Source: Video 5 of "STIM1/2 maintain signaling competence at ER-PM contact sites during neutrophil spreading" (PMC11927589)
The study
The authors image mouse neutrophils settling and spreading on coated glass, and test what the ER proteins Stim1 and Stim2 and related signalling pathways do in calcium signals, actin and cell shape.

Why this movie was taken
It belongs to a set of drug tests on calcium activity in adherent cells. The cells are bone marrow cells from a Cebpa-cre; Salsa6f mouse (Stim1/2 not deleted), plated on weakly adhesive poly-L-lysine. Myeloid cells express Salsa6f in the cytosol: GCaMP6f (green, brighter when calcium rises) joined to tdTomato (red, calcium-insensitive reference). In the overlay, more green relative to red makes a cell look yellower. U73122 (1 µM), an inhibitor of phospholipase C (PLC), is added at 3 min; a label in the frame names it. Single panel, widefield epifluorescence, 60x; external calcium 2 mM. Frames are 1 s apart; the printed clock (min:s) runs from 00:00 to 05:59. Scale bars 20 µm (horizontal) and 8 µm (vertical).

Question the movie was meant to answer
What does calcium do in individual adherent neutrophils before and after U73122 is added, and does anything change, when, and in which cells?

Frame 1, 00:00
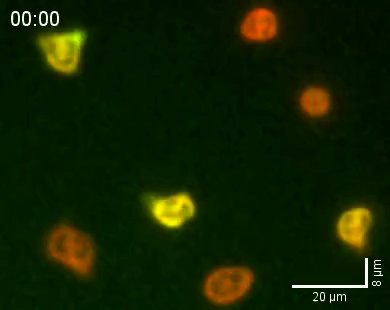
These bone marrow cells, presumably mostly neutrophils, are settling on poly-L-lysine, which holds them by charge rather than as a specific integrin ligand. In neutrophils generally, receptor signalling activates PLC, which makes IP3; IP3 releases calcium from the ER, and store depletion makes Stim1/2 open Orai channels to external calcium, while pumps restore the resting level. U73122 at 3 min will probe how far calcium activity here depends on PLC, although the drug is known to have off-target effects.

Before the drug, the cells are already out of step. The cell with a tapering projection has the strongest GCaMP6f signal relative to tdTomato, and the triangular cell and a third, pointed cell are also raised, so calcium is probably elevated in these three. Two compact round cells and two broader oval or angular cells have low ratios, consistent with resting calcium. The three high cells are all angular or pointed, but one low cell is angular too, so shape does not strictly predict calcium. GCaMP6f is enriched at one corner of the triangular cell and in the neighbouring cell's thin projection; this could be local calcium entry, or edge movement between channel exposures. Darker interior patches are probably nuclear lobes excluding the cytosolic reporter. One frame cannot separate transient spikes from sustained elevation.

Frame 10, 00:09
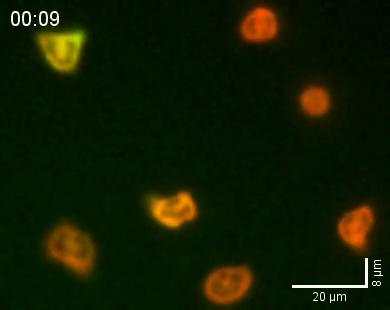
The cell with the tapering projection fires a discrete calcium spike, so these cells pulse calcium before any drug. Its GCaMP6f-to-tdTomato ratio was already falling from an earlier rise at 00:02. At 00:03 it climbs again, most strongly on the projection side, then throughout the cell at 00:04. It stays high at 00:06 and is below its starting level by 00:08. This pattern suggests a local start that spreads within about a second, probably through ER release, Orai entry or both, followed by pumping out and ER reuptake.

The pointed cell simply decays to a low ratio, so its initial signal was the tail of a transient. The triangular cell stays elevated, apparently a sustained state. Its GCaMP6f-rich corner also persists, which makes edge movement a weaker explanation and favours standing local calcium, although channel misalignment remains possible. The round and oval cells stay quiet; the broad angular cell's interior ratio may be starting to rise at 00:09.

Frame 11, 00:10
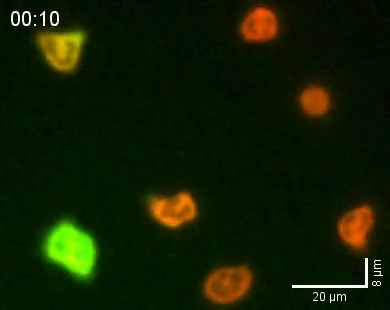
The broad angular cell now fires a cell-wide calcium spike. Between 00:09 and 00:10 it goes from a low ratio to the strongest GCaMP6f signal in the field, confirming that the slight interior rise at 00:09 was probably its onset. The jump fills the cell within one frame, so the starting site cannot be resolved. Such an abrupt rise suggests regenerative release, probably through IP3 receptors sensitised by the calcium they release, with Orai entry possibly adding to it. The cell's outline barely changes, so this is not a spreading or contraction artefact.

The cell with the tapering projection keeps falling toward rest, and the round, oval and pointed cells stay low. Spikes therefore arise cell by cell, without a shared stimulus or a wave passing to neighbours. The triangular cell's ratio also drops, including at its GCaMP6f-rich corner, so the "sustained state" I described may instead be a slowly decaying or fluctuating elevation.

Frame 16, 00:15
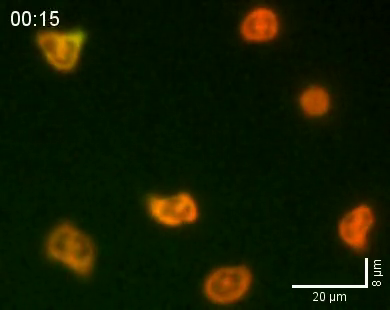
The broad angular cell ends its spike almost as quickly as it began. Its GCaMP6f-to-tdTomato ratio holds high at 00:11, falls steeply through 00:12 and 00:13, and is close to the resting-looking cells by 00:14 to 00:15. A rise within one frame followed by a fall over about three seconds suggests that release and any Orai entry shut off sharply, leaving plasma-membrane pumps and ER reuptake to clear the cytosol; GCaMP6f's own unbinding may stretch the decay a little. The fall is cell-wide and the outline hardly changes, so this brief pulse drives no visible shape response within these seconds.

The triangular cell behaves differently: its body drifts down slowly while its GCaMP6f-rich corner persists, probably reflecting continued local entry, although channel misalignment is still possible. The cell with the projection edges up slightly at 00:14, too little to call a new spike. The other cells stay quiet, so the large spike recruited no neighbours.

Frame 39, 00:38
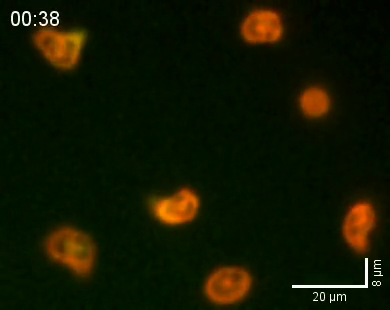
A previously silent cell now joins in: the upper round cell goes from resting to an intense, cell-wide calcium spike between 00:29 and 00:31. It is still clearly elevated at 00:34 and almost back to rest by 00:38, so it clears calcium more slowly than the broad angular cell did. A low resting ratio or compact shape therefore does not mean a cell cannot signal.

Two earlier spikers are rising again at 00:38. The cell with the projection decays to a low ratio by about 00:26, stays there through 00:36, then climbs, most strongly at the projection side, as in its first spike. This supports a recurrent local trigger. The broad angular cell shows a rise confined to its interior, like the one before its 00:10 spike; this may be early release from central ER, after some 28 s of store refilling and receptor recovery.

The triangular cell's body falls, rebounds slightly around 00:24, then falls further, while its GCaMP6f-rich corner persists, so its calcium fluctuates rather than draining evenly. The smaller round, oval and pointed cells stay quiet.

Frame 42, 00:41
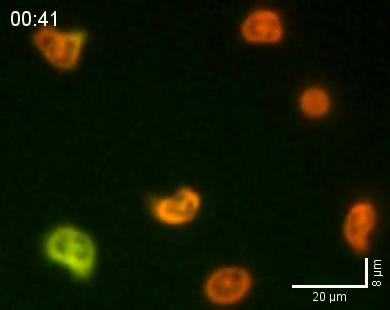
The broad angular cell fires a second cell-wide calcium spike about 29 s after its first, so its pulses recur. Its interior rise at 00:38 was again the prelude: GCaMP6f jumps throughout the cell by 00:39, is still high at 00:40 and is clearly falling at 00:41. The same sequence twice, with a similar time course, suggests a threshold process: a small central release, probably from the ER, builds until IP3 receptors discharge together, then they inactivate and pumps clear the calcium. The quiet gap may reflect store refilling and receptor recovery, but two spikes cannot establish a regular rhythm.

The cell with the projection makes a smaller, graded rise, spreading from the projection side to a peak at 00:40 and easing at 00:41. It was already rising before its neighbour fired, so the overlap is probably coincidence. The upper round cell completes its return to rest; the others show no new spike.

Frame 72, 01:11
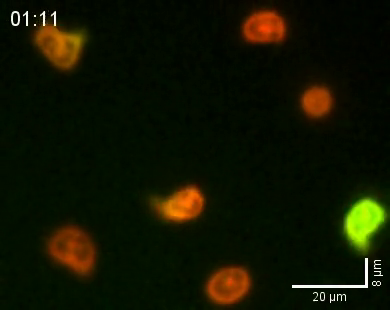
The pointed cell fires an intense, cell-wide calcium spike. It stays near rest through 01:09; at 01:10 GCaMP6f has filled the body while the tapered end lags, and by 01:11 it dominates tdTomato throughout. Release therefore seems to start in the body and sweep toward the taper. Since this cell began the movie with a decaying signal, it is probably another recurrent spiker with a long silent gap, over a minute here. Its body had been broadening gradually while calcium was low, so this shape change precedes the spike. Spreading might help trigger release, but one case cannot show cause.

The cell with the projection now pulses regularly, with strong spikes peaking at 00:51 and 01:03. At 01:02 the front is caught in transit: calcium is high in the projection half and still low at the far side, which fills a second later. It returns toward rest by about 01:08, and at 01:11 calcium is rising again from the projection side. An interval of about 12 s between full-sized spikes suggests that its stores and receptors recover within that time.

The broad angular cell has returned to rest, with no new spike evident. The triangular cell's body is slightly higher than at 00:41, so its elevation keeps fluctuating. The others stay quiet, so pre-drug activity remains asynchronous.

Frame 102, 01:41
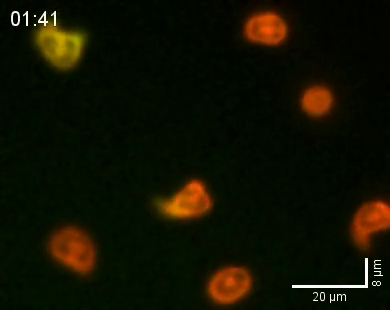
The pointed cell clears its large calcium spike within five seconds: GCaMP6f is close to rest by 01:16 and stays low. Its body then advances away from the tapered end, mostly from 01:26 to 01:41, bending into a comma shape as its far edge leaves the field. This is probably actin-driven protrusion with a trailing tail. The spike could have primed it, but the extension itself needs no sustained global calcium elevation.

The cell with the projection completes strong spikes peaking at 01:13 and 01:28, with low ratios between. Both begin at the projection: at 01:12 and again at 01:27 GCaMP6f is high there while the far side is still low. At 01:41 another rise is starting mainly at the projection, while the body extends the opposite way. The projection may therefore be a rear tail, and the recurrent trigger site, firing every 10 to 15 s here.

The triangular cell climbs gradually from about 01:17, most steeply from 01:22 to 01:26, with its corner leading the body, and remains high through 01:41 apart from a brief dip. This graded plateau suggests sustained entry near the corner or slow clearance, unlike its neighbours' spikes. The other four stay near rest.

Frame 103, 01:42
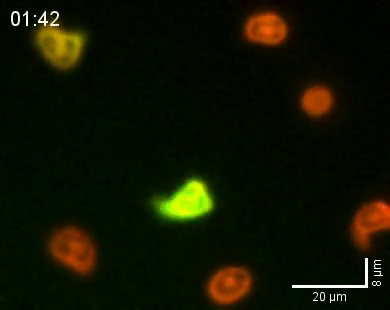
The cell with the projection turns its local calcium rise into a strong, cell-wide spike within one second. At 01:41 GCaMP6f was raised mainly in the projection and adjoining cytoplasm, with the far side near rest; by 01:42 it dominates tdTomato throughout the body and the gradient has gone. Calcium elevation has therefore crossed roughly 10 µm of cytoplasm in about a second. That favours a regenerative wave, probably IP3 receptors along the ER recruiting one another, over passive spread from the projection alone, although Orai entry could contribute. This again fits a recurrent trigger site at the projection, and here the local rise crosses threshold. It follows the previous spike, which peaked at 01:28, by about 14 s, so stores and receptors must recover enough for a large response in that time.

The cell's outline barely changes, so there is no immediate contraction. The triangular cell holds its plateau, and the others remain near rest, so the spike stays private to this cell.

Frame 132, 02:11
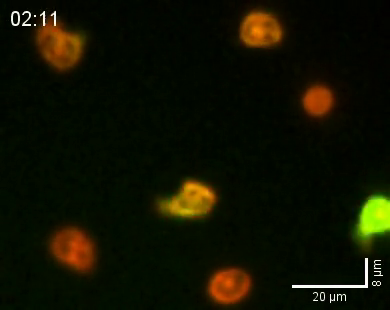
The pointed cell has switched from isolated spikes to a rapid series, so single cells change firing rate before any drug. It fires full-sized spikes of similar height peaking at 01:48, 02:00 and 02:11, nearing rest between them, after a gap of more than half a minute. Each starts in the body and reaches the tail last, the reverse of the cell with the projection, whose rises usually start at its tail-like end. The burst follows the cell's forward extension, so new adhesive contact may be raising PLC activity and IP3, but that is a guess.

The upper round cell also resumes, peaking at 01:45 and again, higher and longer, at 02:03, and is still decaying at 02:11. Both pulses overlap the pointed cell's, but the upper round cell leads in the first pair and the pointed cell in the second, while the small round cell between them stays silent, so coincidence is likely.

The cell with the projection clears its spike by 01:48. It makes small rises from about 01:53 to 02:00, strongest at the projection, that never fill the cell, so local triggers can fail. It then gives a moderate cell-wide pulse peaking at 02:10. The triangular cell's plateau drains to near its earlier low by about 02:00, though its corner persists.

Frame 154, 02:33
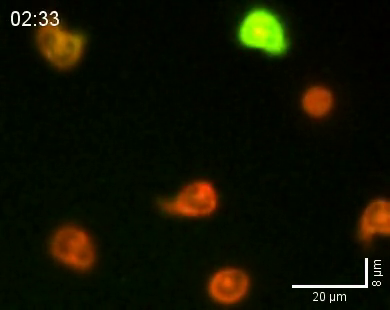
The upper round cell fires its strongest calcium spike so far, after its earlier pulse has fully drained. Its GCaMP6f-to-tdTomato ratio falls from 02:11 to near rest by 02:22 and stays there through 02:30, then GCaMP6f dominates the whole cell from 02:32 and is still at its plateau at 02:33. While calcium is low, the cell also pushes out a corner on the side facing the small round cell. As in the pointed cell, shape change precedes the large spike, so spreading could promote PLC signalling, though two cases remain only a correlation.

The pointed cell keeps bursting, with spikes peaking at 02:19 and 02:29 separated by near-resting ratios; recovery within about 10 s suggests fast store refilling and receptor reset. The cell with the projection gives one sizeable pulse that again builds from the projection at 02:21 to 02:22, peaks at 02:23 and is at rest by 02:29. The triangular cell's body rises slowly again, with small ups and downs, consistent with a fluctuating plateau. The other three cells stay quiet. Shortly before the drug, activity is vigorous but confined to some cells.

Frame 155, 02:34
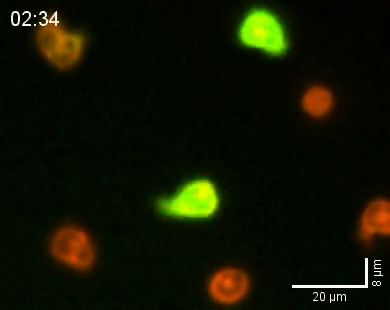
The cell with the projection fires another cell-wide calcium spike, going from near rest at 02:33 to GCaMP6f dominating tdTomato throughout the body and projection at 02:34. Unlike at 01:42, no clear local rise in the projection precedes it. There is only a faint increase across the cell at 02:33, with the projection's tip slightly highest, as it often is at rest, so a start there is possible but unproven; ignition and spread may both fit within one second. The all-or-none jump still suggests regenerative ER release, probably through IP3 receptors, with Orai entry possibly adding to it. It comes about 11 s after the peak of the smaller 02:23 pulse, so stores and receptors again recover quickly enough for a large response.

The upper round cell remains near its peak, so two spikes now overlap. With the small round cell and others still quiet, coincidence is likelier than a shared signal. The spiking cell's outline hardly changes, and the triangular cell holds its plateau.

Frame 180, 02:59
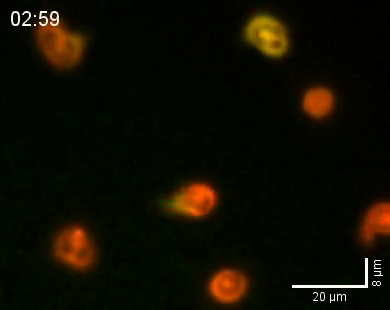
The cell with the projection starts another local calcium rise just before the drug. Its 02:34 spike clears by about 02:42; it then gives a moderate cell-wide pulse peaking at 02:48 and rests from about 02:52 to 02:58. At 02:59 GCaMP6f is raised in the projection and the adjoining cytoplasm, while the far side of the body is still near rest. This again supports a trigger site there, though whether it reaches threshold is not yet visible. Its pulses since 02:10 have come about every 11 to 14 s, so a new one is due.

The small round cell also signals at last, with a moderate cell-wide pulse between 02:45 and 02:50, so a compact cell can be a rare spiker. It overlaps the projection cell's 02:48 pulse, but it starts first and no earlier pulses were shared. The upper round cell clears by 02:42, rises slightly at 02:53, then fires abruptly at 02:56, peaks at 02:57 and is already falling at 02:59.

The pointed cell's burst has paused since 02:29, and the triangular cell's body drains while its corner persists. The baseline thus fluctuates widely, so one cell falling silent after U73122 would not by itself show PLC dependence.

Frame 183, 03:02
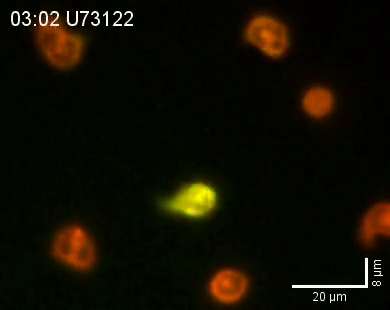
The cell with the projection carries its local calcium rise over threshold just as U73122 arrives. At 02:59 GCaMP6f was raised only in the projection and adjoining cytoplasm; by 03:00 it dominates tdTomato throughout the cell. It stays high at 03:01 and is clearly falling everywhere by 03:02. As at 01:42, this supports a trigger at the projection feeding regenerative release, probably through IP3 receptors. Because the rise began before the drug label appeared, U73122 did not start this spike. Its completion says little about PLC, since IP3 already made can still open receptors and the drug needs time to mix and enter cells.

The upper round cell's GCaMP6f signal falls steadily from 02:59 to 03:02, much like its earlier decays, so early inhibition need not explain it. The triangular cell's corner remains slightly raised, and the other cells stay near rest. No drug effect is discernible yet; the test is whether new spikes follow.

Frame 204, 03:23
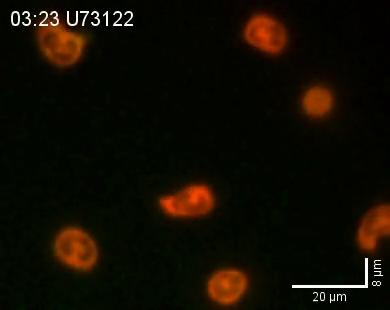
The repetitive spiking falls silent in the first 20 s or so of U73122. The cell with the projection clears its last spike by about 03:07, and its GCaMP6f-to-tdTomato ratio stays at rest through 03:23, without the local rise at the projection that preceded most earlier spikes. The upper round cell pauses on a low shoulder, then drains to rest by about 03:16, and no other cell spikes. Falling IP3 as PLC is blocked would explain this. The projection cell has been without a new spike for 23 s, longer than its usual 10 to 15 s interval, but it twice went about 27 to 35 s between clear spikes before the drug, so the silence is not yet conclusive.

No cell develops a new sustained elevation. The triangular cell's body holds a low, nearly steady ratio with its corner still above it, and the broad angular and oval cells barely change. U73122 therefore causes no visible surge of calcium here.

Shape changes while calcium is low. The thin projection becomes a short, blunt, tdTomato-rich end, probably by partial retraction, so the former trigger site is also being remodelled. The broad angular cell rounds into an oval. Either could be ordinary cytoskeletal remodelling rather than a drug effect.

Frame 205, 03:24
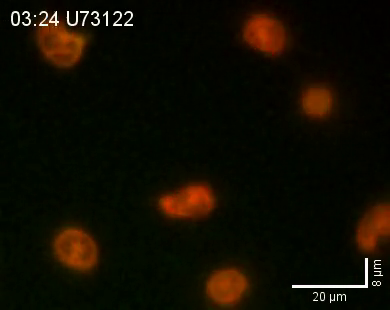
Calcium does not visibly change in any cell during this second, so the spiking cells remain silent under U73122. The cell with the former projection keeps a low GCaMP6f-to-tdTomato ratio throughout its body. Its blunt end shows only a faint GCaMP6f-tinted rim, too weak to call a renewed local trigger. All the cells soften and dim together in both reporters, which fits a slight focus shift rather than calcium clearance or a change in cell shape.

The triangular cell's body is now no higher in ratio than its quiet neighbours, but its corner remains above the body, so a local difference outlasts the spikes around it. This fits continued calcium entry there, though that remains a guess. It is now 24 s since the projection cell's last spike began, longer than most of its pre-drug intervals but within its two longest. PLC block is therefore plausible, but only a longer silence across several former spikers would make it convincing.

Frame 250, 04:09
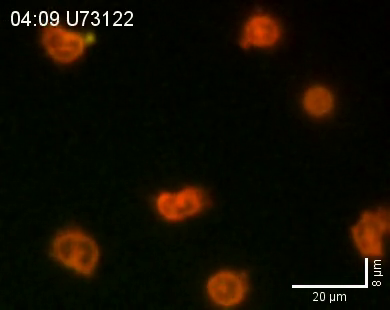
The spikers stay silent, and the pause now clearly outlasts those seen before the drug in two cells. The projection cell has not spiked for 69 s, against at most about 35 s earlier, and the pointed cell for 100 s, against about 70 s. The upper round cell, at 72 s, has only just reached its longest earlier gap, and the broad angular cell had already stopped. Every second stays near rest, while earlier spikes lasted 2 to 7 s, so missed spikes are unlikely. This strengthens the case for PLC block lowering IP3; loss of PLCγ2 likewise makes sporadic calcium activity rare in neutrophil-like HL60 cells (PMC12354650).

The triangular cell's body falls slightly further. Beside its corner, a small GCaMP6f-rich knob emerges from about 03:38; its ratio peaks near 03:50, then eases as tdTomato fills it. It is probably a bleb or thin protrusion with transient local calcium entry or a membrane leak, though ratios in so thin a structure are uncertain.

Remodelling continues without spikes: the projection cell becomes bilobed, the pointed cell's edge turns ragged, and three other cells put out small points. Actin-driven protrusion therefore does not need repeated global spikes. Ring-like dark zones in two cells fit the ring-shaped nuclei known from mouse neutrophils.

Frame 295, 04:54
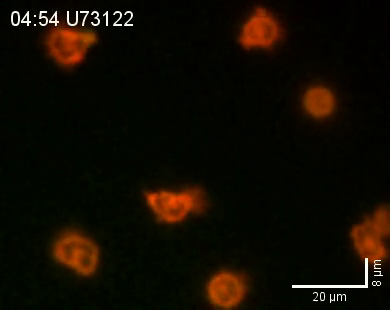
The former spikers remain silent, and the silence now exceeds the pre-drug pauses of three cells. The projection cell and upper round cell have gone nearly two minutes without a spike, and the pointed cell over two, against longest earlier gaps of about 35 s for the first and a little over a minute for the others. This fits PLC block leaving too little IP3 for regenerative release. Strong off-target store emptying alone is less likely: emptying the ER with thapsigargin in the same study's recording drives most cells to a high ratio, and no cell does that here. However, U73122 can also reduce calcium influx in rat neutrophils (PMC1888687), so the target is not settled. The broad angular cell remains uninformative because it was already silent long before the drug.

The triangular cell's body is now near rest. Its GCaMP6f-rich knob broadens into a flap joined to the body, while its ratio fades, so local calcium is probably declining there too.

Protrusion continues: the projection cell extends a pointed end, mostly by 04:32, opposite a thin, dim fringe, and the upper round cell adds a second point. Both hold low ratios, so actin remodelling evidently survives the loss of spikes.

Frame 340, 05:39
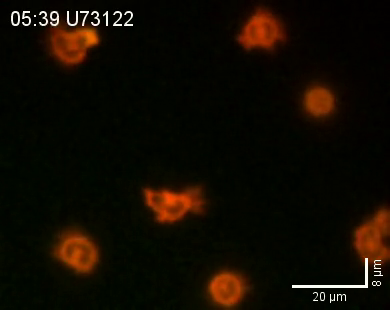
The former spikers stay silent more than two and a half minutes into U73122, while the triangular cell keeps a local calcium difference in its flap. There the GCaMP6f-to-tdTomato ratio climbs again to about 05:15, then eases through 05:39 as tdTomato keeps brightening and GCaMP6f stays almost level, and it remains above the near-resting body. Calcium in the flap thus rebounds briefly after its earlier decline. Because Salsa6f is a single fusion protein, more tdTomato without matching GCaMP6f probably means that the flap is filling or thickening with cytoplasm, as a bleb or lobe would, while its calcium falls. Local entry or a membrane leak could sustain what remains, and a narrow neck may limit its spread into the body. PLC block therefore still fits the loss of global spikes better than loss of all calcium signals.

The projection cell's outline becomes more jagged and the upper round cell gains a further point, both at low ratios, so edge remodelling continues without visible spikes.

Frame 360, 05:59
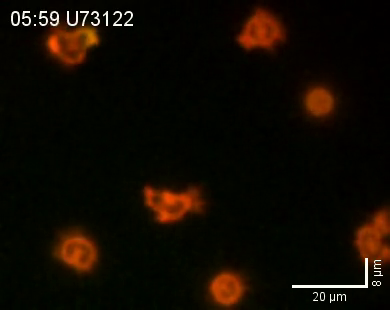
The triangular cell abruptly pushes out a rounded bulge on the side opposite its flap, without a calcium spike. The bulge is absent at 05:42, appears at 05:43, is nearly full-sized by 05:46 and then persists. Such speed and roundness suggest a bleb, in which pressure drives cytoplasm into membrane that has come away from the actin cortex. It is rich in tdTomato with a GCaMP6f ratio like that of the body, so calcium there is probably near rest. A new protrusion therefore need not carry high calcium, and the flap's signal is not explained by bulging alone. As the bulge forms, the flap's ratio steps up modestly and its tdTomato begins to dim. Cytoplasm may be shifting from flap to bulge while local entry or a leak continues; the timing is visible, the link is a guess.

No cell shows a spike, and the other outlines barely change. The movie ends after nearly three minutes in which the former spikers stay silent. This supports PLC-dependent spiking. Spontaneous decline is less likely, since in the same study's drug-free recording cells still spike past four minutes, but without a vehicle or inactive-analogue control, off-target effects remain possible.

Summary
Adherent neutrophils probably generate spikes when PLC makes IP3, IP3 receptors release ER calcium and Orai channels add external calcium; pumps then restore rest. Only the resulting cytosolic calcium is measured here. Before U73122, the cells act independently, with spikes about 2 to 7 s wide at half height. The broad angular cell spikes at 00:10 and 00:39. The upper round cell spikes at 00:31, 01:45, 02:03, 02:32 and 02:57. The pointed cell fires at 01:11, extends, then fires five times from 01:48 to 02:29, each imaged onset starting in the body. The projection cell pulses most persistently, mostly every 10 to 15 s, usually starting at its projection. The small round cell gives one moderate pulse at 02:46 to 02:48, the oval cell shows none, and the triangular cell holds a fluctuating elevation. The projection cell's last spike, peaking at 03:00, began just before the drug label appeared. Afterwards no cell-wide spike occurs. The triangular cell's body is already low at 03:02 and drains further by about 04:54, but its flap keeps a modestly raised ratio to 05:59. Several edges keep remodelling.

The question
Individual neutrophils show asynchronous, recurrent spikes before U73122, and no new spike starts after the one under way when it is added. The change is clearest in the projection, upper round and pointed cells. They end silent for about 180, 180 and 210 s, against longest earlier gaps between clear spikes of about 35, 74 and 71 s. The broad angular cell was already silent after its second spike, and the small round and oval cells signalled too rarely to judge. The triangular cell's body elevation was falling before the drug, so its loss cannot be assigned to it. This supports PLC-dependent spiking, as does the rarity of sporadic calcium activity in neutrophil-like cells lacking PLCγ2 (PMC12354650). Spontaneous decline is less likely, since drug-free cells in the same study still spike past four minutes. Simple store emptying is also less likely, since thapsigargin there raises calcium in most cells and U73122 does not. But U73122 can also reduce calcium influx in rat neutrophils (PMC1888687), and with seven cells and no inactive-analogue control, the target remains open.

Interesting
1. The projection cell's rises usually begin at its projection and sweep forward (00:03, 01:02, 01:12, 01:27, 01:41, 02:59), and some rises fail to fill the cell (01:53 to 02:00). The pointed cell's start in the body and reach the tail last. The trigger site may thus differ between cells, possibly where ER contacts or channels are dense. I am confident of the projection cell's local start, less of its cause. Faster TIRF imaging of Salsa6f with Orai or Stim1 labels, and calcium removal, could test it.

2. The triangular cell's GCaMP6f-rich corner, and later its knob and flap, stay above the body even under U73122, peaking near 03:50. This could be local entry or a membrane leak. Confidence is moderate, since one cell shows it and channel misalignment could exaggerate it. Orai block, calcium removal and a membrane-impermeant dye would separate these.

3. After spikes cease, the projection and upper round cells become jagged and the triangular cell bulges at 05:43 to 05:46. Protrusion thus needs no ongoing global spikes; U73122 might even alter cortex attachment by changing PIP2. I am confident of the remodelling, but not of a drug effect. Imaging actin and PIP2 with vehicle, U73343 or PLC deletion would test it.

